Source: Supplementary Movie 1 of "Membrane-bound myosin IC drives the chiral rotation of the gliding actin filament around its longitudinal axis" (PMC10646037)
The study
The authors anchor purified full-length Drosophila myosin IC, a single-headed motor, to a fluid supported lipid bilayer containing PI(4,5)P2 on glass, add actin filaments and ATP, and track the filaments in three dimensions. There are no cells.

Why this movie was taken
It is an example recording from the tracking assay. A prism splits the light, so the two circles side by side are two images of the same field; the spot's x and y come from the average of the pair and its height (z) from the difference in y between them. The first part, labelled "actin filament" (×1 speed, about 3 s), shows Alexa 647-labelled rabbit actin. The second, labelled "QD" (×100 speed, about 7 s), shows a quantum dot bound to the filament; the filament itself is not imaged then. Frames 1.0 s apart; scale bar 5 µm; image 33.8 × 19.4 µm. Lipid mix for this movie is not stated (standard: 6% PI(4,5)P2, 94% DOPC).

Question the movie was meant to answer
How does a quantum dot attached to an actin filament move over membrane-bound myosin IC?

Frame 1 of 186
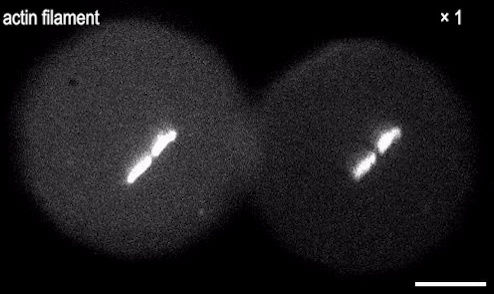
This is a cell-free system of three working parts: a fluid lipid bilayer, Drosophila myosin IC held on it, probably by its tail binding PI(4,5)P2, and actin filaments lying on the motors. Each single-headed myosin binds actin, swings its lever arm as it releases phosphate and then ADP, and lets go when it binds new ATP. Class I myosins walk toward actin's barbed end, so a filament gliding over them should travel pointed end first. One head cannot hold on continuously, so several must share the work, and because lipids flow, part of each stroke may drag the anchor backward instead of moving actin. A quantum dot on the filament's side will report its path and height, showing whether the motors only push the filament along or also twist it about its long axis.

At present, one Alexa 647-actin filament about 5 µm long lies nearly straight and in focus along its length, as expected for stiff actin held close to the membrane. A dim break near its middle appears in both views, so it belongs to the specimen: perhaps a poorly labelled stretch, dye quenched by the quantum dot, or two filaments end to end. Motors and membrane are unlabelled, and one frame cannot show gliding or polarity.

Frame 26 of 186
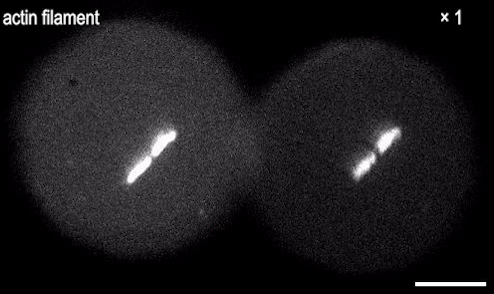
The actin filament stays held in place: both ends, its orientation and the dim break match the earlier frame in both views, and its trailing and leading ends shift by no more than about 0.02 µm. A free filament this short would diffuse and wobble visibly within a second, so myosin IC probably grips it at many points along its length. Individual heads can bind and release while the rest keep hold, and together their lipid anchors would add enough drag to suppress sideways drift, unless some are stuck to the glass.

The stillness does not show that the motors are idle. The actin part consists of separate pictures taken 1.0 s apart, and this is the second of them, so only about 1 s has passed. Drosophila myosin IC glides actin at only about 20–35 nm/s even when fixed to glass (PMC10374968), so the advance expected here is near or below what can be seen. The fixed break still looks like a feature of the specimen, but its cause remains open. Direction and twist cannot be judged yet.

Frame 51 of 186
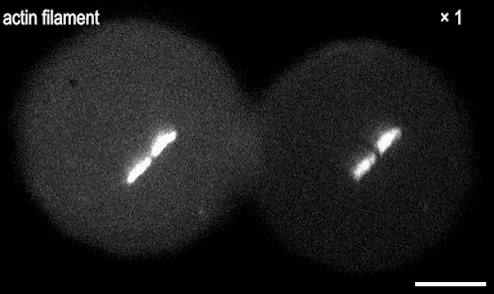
The actin filament is still held where it was. Its ends and orientation match the previous frame in both views, and the unchanged offset between the views means its height has not visibly shifted either. The absence of visible sideways wobble strengthens the case for attachment at several points, probably by myosin IC heads taking turns.

This is the third picture, about 2 s after the first, and the end that stays sharpest has shifted by less than about 0.02 µm, which limits net gliding in this window to about 10 nm/s. That is slower than Drosophila myosin IC on glass in other work (21–33 nm/s, PMC10374968), but it still allows slow motility, because many attached heads or anchor slip could cut the pace; it equally fits a brief stall or a filament stuck to the glass. Twisting is not excluded: a filament labelled all around looks the same as it turns about its axis, which is why an off-axis quantum dot followed for longer is needed.

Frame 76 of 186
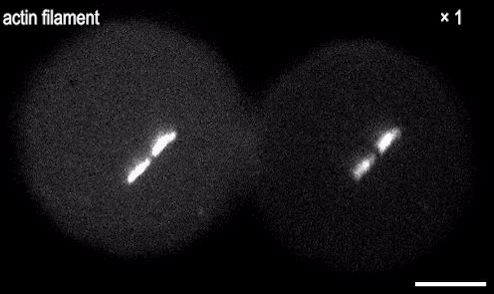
The actin filament is still held in place over myosin IC, with its position, orientation and the offset between the two views unchanged, so neither gliding nor a height change is visible. What changes is its fluorescence: both halves look thinner and the central break wider. Most of this comes in one step in this fourth picture, when the background falls by about a quarter to a third in both views, so a drop in illumination or exposure is the main cause. Alexa 647 bleaching probably adds only the slower fading seen over the first two seconds. The halves have not moved apart, so this is no evidence that the filament is being pulled in two or severed.

About 3 s have now passed. Fading blurs the ends, so the limit on net gliding stays near 10 nm/s, set by the steadier earlier pictures. Slow class I motility still fits, as does a stalled filament.

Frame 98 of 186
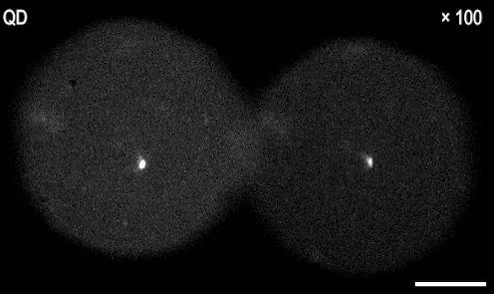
The filament has not disassembled. The recording has switched to the quantum dot, so actin is now out of sight and the dot stands in for it. One bright spot appears in each view, within about 0.15 µm of the line the filament occupied and roughly 1.5 µm from its nearer end, as expected for a dot carried on actin over myosin IC.

The dot sits about 0.85 µm from the filament's dim break. This is the first frame of the dot recording, so unless the change of filters took minutes the filament has had little time to slide that far, and quenching by this dot now looks an unlikely cause of the break. From here on each frame spans more real time. If the file plays at one constant rate, the 1.0 s actin pictures held for 25 frames each make a ×100 frame about 4 s; if this part really lasts the stated 7 s, a frame is nearly 8 s. Speeds therefore carry a twofold uncertainty. One position cannot separate gliding from a fixed attachment site. The offset between views roughly matches the filament's, giving a starting reference for height but no evidence of twist yet.

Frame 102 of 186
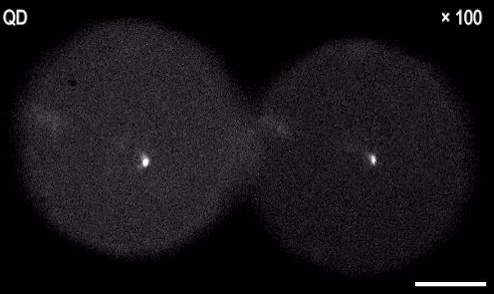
Myosin IC now appears to be transporting the filament: the quantum dot has moved about 0.27 µm, by small shifts that add up in the same direction and match in both views. Free diffusion would wander back and forth, whereas a steady drift suggests that several heads take turns pulling while others hold on. At 4–8 s per frame this is roughly 9–17 nm/s, so the 2–3 s of actin imaging could have shown only a few tens of nanometres. That weakens the idea of a filament stalled or stuck to the glass, although with one dot, stage drift is not ruled out. The pace is below the 21–33 nm/s of Drosophila myosin IC on glass, a motor that releases ADP at only about one per second (PMC10374968). Heads that hold on may set the pace; anchor slip is less favoured, because vertebrate Myo1c moves unloaded actin over fluid bilayers almost as fast as over a rigid surface (PMC4860596).

The vertical offset between the views has not visibly changed, so there is no sign of a height change. A dot circling the filament would rise and fall by only tens of nanometres, so twist cannot be judged yet. If the filament is gliding, its leading end is probably the pointed one.

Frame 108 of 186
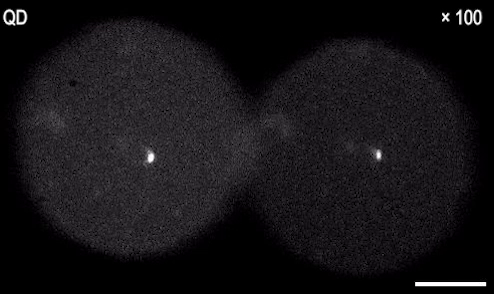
Myosin IC keeps sliding the actin filament at an almost constant pace: the quantum dot advances another 0.5 µm or so, moving the same way in every frame and by matching amounts in both views. At 4–8 s per frame that is about 10–20 nm/s, little different from before given the measurement error. Each frame's gain of roughly 80 nm far exceeds one myosin I stroke (about 10 nm in other work), so many strokes must add up between frames. This smooth progress suggests that a team of heads shares the load, any anchor slip in the fluid bilayer being spread among them, without visible pauses or reversals.

A faint, out-of-focus patch appears in both views and does not follow the dot, which makes stage drift less likely, although its changing shape makes it a weak landmark.

The offset between views is nearly steady and no clear sideways swing appears, so twisting remains neither shown nor excluded.

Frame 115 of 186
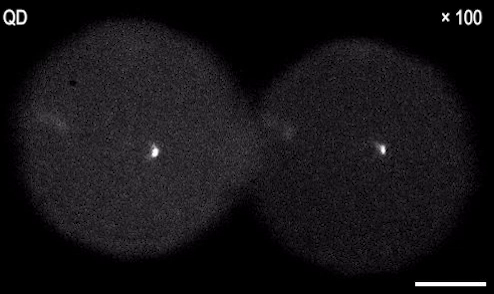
Myosin IC keeps the filament gliding, perhaps slightly more slowly. The quantum dot advances roughly another 0.45 µm in the same general direction, matched in both views, with no stall or reversal. At 4–8 s per frame that is about 8–17 nm/s, so the team of heads has probably neither gained nor lost much grip as the filament moves over new patches of membrane.

The faint patch changes shape from frame to frame, so it may be a loosely tethered or out-of-focus dot, and stage drift is still not firmly excluded. A dim signal that comes and goes beside the tracked dot is probably another such dot.

The path looks nearly straight, but over this distance a gentle curve would bend it by only nanometres. The offset between views falls by about 0.03–0.04 µm around frames 113–114. That is more than the frame-to-frame scatter of about 0.01 µm and the size expected if the dot were moving round the filament, but a single change cannot separate twist from the filament bobbing on its motors.

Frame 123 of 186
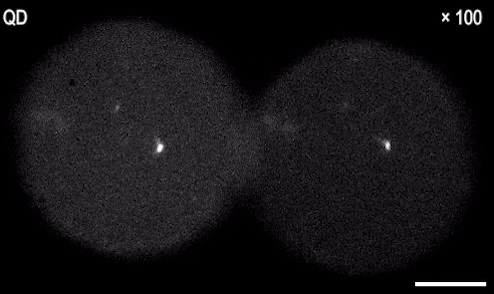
Myosin IC is still moving the filament, a little more slowly than at first. The quantum dot advances about 0.4–0.45 µm, averaging roughly 7–14 nm/s at 4–8 s per frame, and gains ground in every frame. Perhaps more heads are holding on, or anchors slip in the lipid.

The dot also takes a dogleg: over frames 116–119 it swings about 0.2 µm to one side, then returns by frames 122–123, as seen in both views. Its forward steps shrink briefly at frame 119, but it is moving sideways then, so this is not a pause. The swing is too large for a dot circling a thin filament and fits the filament being steered or swung sideways by a few motors, though stage jitter could shift both views together. Meanwhile the vertical offset creeps back up by about 0.02 µm, reversing its earlier fall, as a turning or bobbing filament would do; twist remains unresolved.

Faint spots appear briefly elsewhere, one in both views with nearly the tracked dot's offset. These are probably stray dots touching the surface near the same height.

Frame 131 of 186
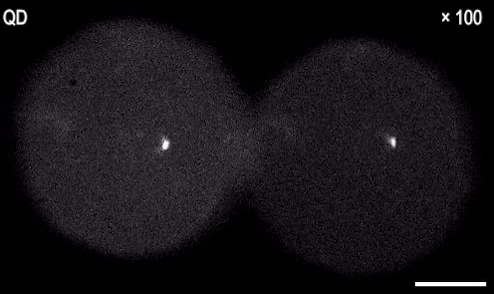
Myosin IC apparently keeps hauling the filament while its quantum dot goes dark. The dot is last bright at frame 125, is missing from both views in frames 126–129 and is back by frame 130, while the background and a faint stray spot persist into the gap, so illumination did not fail. It returns about 0.25 µm farther on, with little change in height offset. Known quantum-dot blinking, in which the crystal's emission switches off, explains this best. If the filament had detached and diffused away, returning so close to its path at the expected distance would be unlikely. The all-or-none loss also suggests a single dot.

The stray spot is a useful landmark: from frame 122 it stays put within about 0.03 µm while the tracked dot advances about 0.2 µm, so here at least the motion is not stage drift.

At 4–8 s per frame, the net advance of about 0.45 µm gives roughly 7–14 nm/s, so enough heads probably kept hold throughout, although a brief pause in the dark would be missed. The gap also hides any turning within it.

Blinking may also explain stray spots that seemed only to touch the surface briefly.

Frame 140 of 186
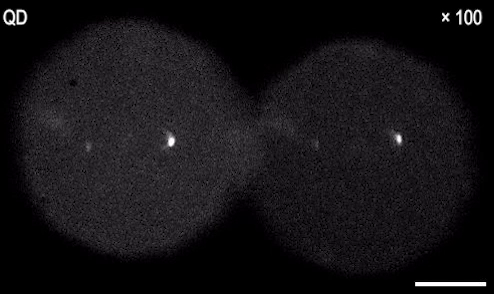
Myosin IC is still hauling the filament: the quantum dot advances another 0.45 µm or so, matched in both views, or roughly 6–12 nm/s at 4–8 s per frame. Progress looks slower around frames 133–137 and faster afterward, which fits a changing number of pulling and holding heads, though the difference is close to position error. Since the dot appeared, the filament has moved about 2.5 µm, half its length, so it has probably been handed to many new motors without losing its grip. The dot now runs about 0.45 µm to one side of the line the actin first occupied, so the leading end was probably steered off its original axis.

The dot dims sharply around frames 133–134 and again at 136 in both views, then recovers without leaving its path. Rapid blinking averaged within a frame probably explains this better than a rise from the membrane. Such partial dimming weakens the all-or-none argument for a single dot.

A faint second dot appears nearly 6 µm away at a similar height, too far to ride the same 5 µm filament. The offset between views dips by about 0.02–0.03 µm around frames 132–137 and recovers by 138–140. This second dip comes roughly 1.1 µm of travel after the first, which suggests slow, regular turning, but two dips do not yet make a rhythm.

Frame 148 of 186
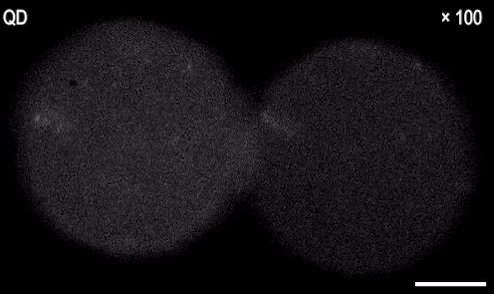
Myosin IC still carries the filament forward until the quantum dot goes dark again, but more slowly. From frame 140 to 147 the dot advances only about 0.25–0.3 µm, matched in both views, or roughly 5–9 nm/s at 4–8 s per frame, and between frames 144 and 146 it almost stops. Perhaps fewer heads are pulling, or heads that detach slowly are acting as a brake; lipid anchor slip could also cut the useful stroke. The stop lasts only about two frames, close to position error.

The dot dims at frame 143, recovers on its path, then disappears from both views at 148 while the faint patch and background remain. Another blink is the likeliest reading, since a filament held by several heads is unlikely to release abruptly, but detachment of the dot or filament cannot be excluded until the dot returns.

The faint second dot was gone by frame 141, so it cannot serve as a landmark. The offset between views rises to about 0.03 µm above its average over frames 144–147, about 1 µm of travel after its previous high. Highs and lows now alternate about once per micrometre, which suggests that the filament is also turning about its axis as it glides, carrying the dot up and down.

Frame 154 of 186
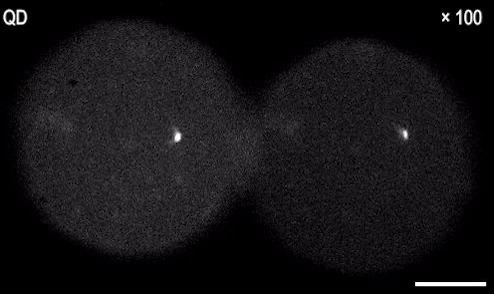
Myosin IC has kept its hold on the filament. The quantum dot is back in both views by frame 149, close to where it was last seen, so detachment at frame 148 is now unlikely and blinking explains the gap. It fades again to near darkness at frame 152 and recovers on its path.

Gliding continues in the same general direction but slowly: since frame 149 the dot has advanced only about 0.2 µm, or roughly 5–9 nm/s at 4–8 s per frame. Each frame's step is close to position error, but the sum appears in both views. With the previous stretch, this is about half the early pace. Probably more heads are holding than pulling, through fewer active motors on this patch of membrane, light-damaged heads acting as brakes, or falling ATP and rising ADP delaying release; in other work, ADP does slow Drosophila myosin IC (PMC10374968). One filament cannot separate these.

The offset between views comes down from its high near frame 145 to around its average, continuing the slow rise and fall that a dot on a turning filament would show.

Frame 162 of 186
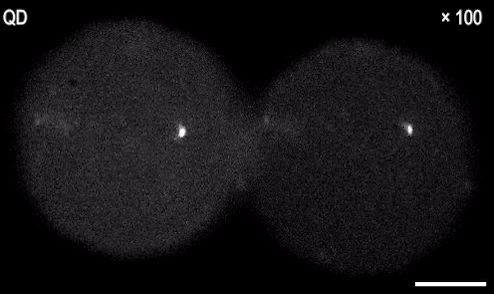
Myosin IC has picked up the pace again. The quantum dot advances about 0.45 µm in the same general direction, by matching amounts in both views, or roughly 7–14 nm/s at 4–8 s per frame. Small forward shifts add up through the interval with no visible stall, reversal or blackout.

The slowing was therefore temporary. Recovery argues against falling ATP, rising ADP or permanently light-damaged heads as the main cause, because those should persist or worsen. More likely, the balance of pulling and holding heads shifted as some let go and the filament reached other motors, or a local brake was released. Altered anchor slip in the lipid could also contribute.

The filament has now carried its dot about 3.5 µm in all, so many motors have probably shared the work. The offset between views is low again around frame 157, about 1 µm of travel after its previous low. The change is small, but it keeps the spacing expected if the filament turns once per micrometre or so as it advances.

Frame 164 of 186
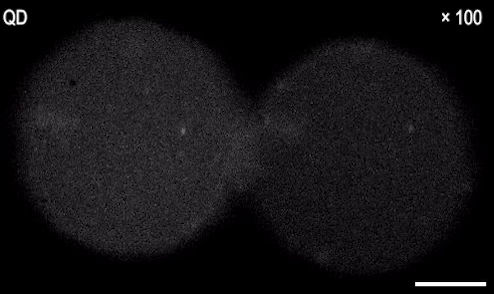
Myosin IC probably still holds and moves the filament while the quantum dot's emission collapses. The dot stays bright through frame 163, then at 164 falls abruptly to a faint remnant in both views, while the background persists. The remnant lies about 0.1 µm farther along the same path, or roughly 6–13 nm/s at 4–8 s per frame. That matches the recovered pace, but over two frames it is close to position error, especially with so dim a spot.

Blinking again explains the loss best: a crystal that is off for most of an exposure leaves a weak spot in the right place. A filament lifting away should blur the dot or change the offset between views, yet the remnant is compact and the offset stays close to its average. Dimming therefore says little about the motors, and the weaker signal makes height, and so twist, harder to measure here.

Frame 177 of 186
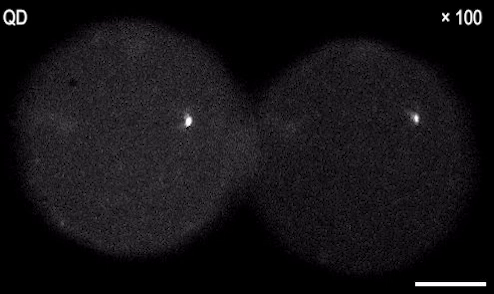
Myosin IC has kept its grip on the filament and is still moving it. The quantum dot brightens from its faint remnant, partly by frame 166 and fully by 168, while staying on its path, so blinking, rather than loss of the filament, is confirmed as the likely cause of the dimming. The dot moves about 0.75 µm, matched in both views, or roughly 7–15 nm/s at 4–8 s per frame. Progress seems slower between frames 168 and 171 and faster at the end, but bursts this short are near position error.

The dot has now travelled about 4.3 µm, almost the filament's own length. The filament has probably passed from its original motors to an almost new set, so motility does not depend on a few special or stuck heads.

From frame 175 to 177 the dot swings sideways by nearly 0.2 µm in both views, to the same side as the earlier dogleg. Steering by a few motors fits better than a dot circling thin actin; the faint patch makes no matching jump, although it is a poor landmark. The offset between views drifts down by about 0.03 µm to a low around frames 172–176, again about 1 µm of travel after the previous low, as continued turning would predict.

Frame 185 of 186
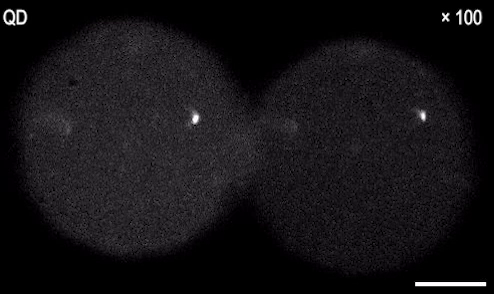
Myosin IC is still carrying the filament as the movie nears its end. The quantum dot stays bright and advances about 0.5 µm in the same general direction, by matching amounts in both views, or roughly 8–15 nm/s at 4–8 s per frame. The path swings back from its sideways excursion at frame 181. The dot gains slightly less per frame after frame 182, but that difference is close to position error.

Since the dot appeared, the filament has moved about 4.8 µm, roughly its own length, at an average of 7–14 nm/s. Slow, uneven but persistent gliding without visible reversal fits many single heads binding and releasing in turn, enough of them always attached to resist the fluid bilayer's slip.

The offset between views is low again near frame 180 and back near its average by 181–185. Over the whole path it rises and falls by about 0.03 µm once per 1.05 µm or so, more regularly than slow random drift would. Myosin IC is therefore probably twisting actin as well as pushing it, with four to five turns so far. Handedness cannot be read here, because which sign of the offset means higher is not given. That matters because, in other work, Drosophila class I myosins influence left–right asymmetry, and the motor domain sets its direction (PMC10374968).

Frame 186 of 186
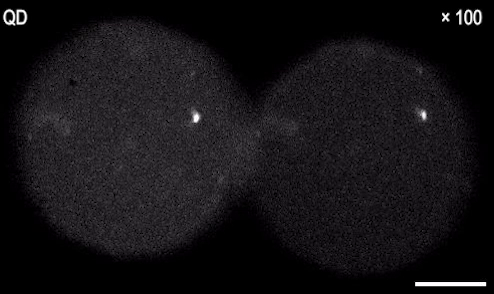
Myosin IC still holds the filament in the last frame, with no sign of release. The quantum dot lies about 0.07 µm farther on in both views, roughly the usual gain per frame (8–17 nm/s at 4–8 s per frame), but one such shift is close to position error, so the evidence for motion remains the whole track of about 4.9 µm. Over that distance the simplest account is still a changing team of single heads, some pulling and some holding, anchored through a fluid bilayer.

A faint spot appears about 3 µm from the dot in both views, with nearly the same offset, so it is probably a real emitter near the same height, such as a stray dot. With actin unimaged and only one frame, whether it touches this filament is unknown.

The tracked dot's height offset is near its average here. The track as a whole shows slow, persistent transport with a small, regular rise and fall about once per micrometre, the pattern expected if the strokes also turn the filament about its axis. The sense of that turning is not settled by this movie.

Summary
Myosin IC anchored in a fluid lipid bilayer uses ATP to move actin. Each single head binds, strokes and releases, so steady transport needs several heads sharing the filament while their anchors resist slipping in the lipid. The actin part is four pictures taken 1.0 s apart, each held for about 25 frames (frames 1–97). In it a filament about 5 µm long stays in place to within about 0.02 µm over the first 2 s, too short a time for slow gliding to show clearly. In the quantum dot part (frames 98–186) real time is uncertain: about 6 min if the file plays at one constant rate, about 12 min if this part lasts the stated 7 s, so speeds are given for 4–8 s per frame. The dot travels about 4.9 µm in one general direction, at an average of 7–14 nm/s, gaining ground in every frame where it can be followed. It is fastest early on (about 75 nm per frame up to frame 112), slows to about half that over frames 140–154, almost stopping at 144–146, then recovers to about 56 nm per frame. These ratios do not depend on the time base. Dark or dim spells (frames 126–129, 133–136, 143, 148, 150–152, 164–167) end with the dot back on its path, so they are probably blinking rather than release.

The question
The dot moves slowly and persistently forward, without reversal, along a path whose average direction lies about 8° from the original filament. Frames 98, 131, 162 and 186 show this in both views, so myosin IC is carrying the filament roughly lengthwise. A stray spot that stays put over frames 122–127 while the dot advances argues against stage drift. The dot also rises and falls. This is too small to see by eye, but the vertical offset between views oscillates by about ±14 nm with a period of about 1.05 µm of travel. Highs fall near frames 106, 124, 144, 166 and 185, and lows near 114, 134, 157 and 176. The fit holds in both halves of the track, exceeds what slowly drifting noise gives, and is absent from the horizontal offset. The simplest reading is that the filament turns about its axis roughly once per micrometre, four to five turns in all, so the dot follows a corkscrew. A bobbing filament is not fully excluded, because the matching sideways swing is buried under larger meanders. Handedness is not answered, since the sign of height and the filament's polarity are not marked; barbed-end-directed stepping is assumed from other work.

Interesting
First, gliding slows and then recovers. The balance between pulling and holding heads, or anchor slip, may vary across the membrane. The pace is below that of Drosophila myosin IC on glass (21–33 nm/s, slower at higher motor density, PMC10374968), and vertebrate Myo1c glides actin almost as fast on fluid bilayers as on rigid surfaces (PMC4860596), so holding heads are favoured over slip. Confidence is moderate to high for frames 140–154 and low for brief pauses. Varying motor density, ADP and lipid fluidity while tracking labelled myosin would separate these.

Second, the dot makes two quick sideways swings of about 0.2 µm to the same side and back (frames 116–122 and 175–181), nearly 3 µm of travel apart. They are too large for circling a thin filament; a few motors may steer or swing the filament. Confidence in the cause is low, since stage jitter is possible, and in other work Drosophila myosin IC on glass showed no preferred turning direction (PMC10374968). Many longer tracks with fixed beads and polarity-marked actin would show whether swings favour one side and whether they are linked to the twist.

Third, the filament has a dim central break (frames 1–97) whose halves do not move apart; its apparent widening comes with fading. The dot lies about 0.85 µm away when first seen, so quenching by it is unlikely. The break may be a poorly labelled stretch or two filaments end to end, which would change how many motors share this load. It is real in both views; its cause is uncertain. Re-imaging actin after gliding, or labelling it in two dyes, would test this.

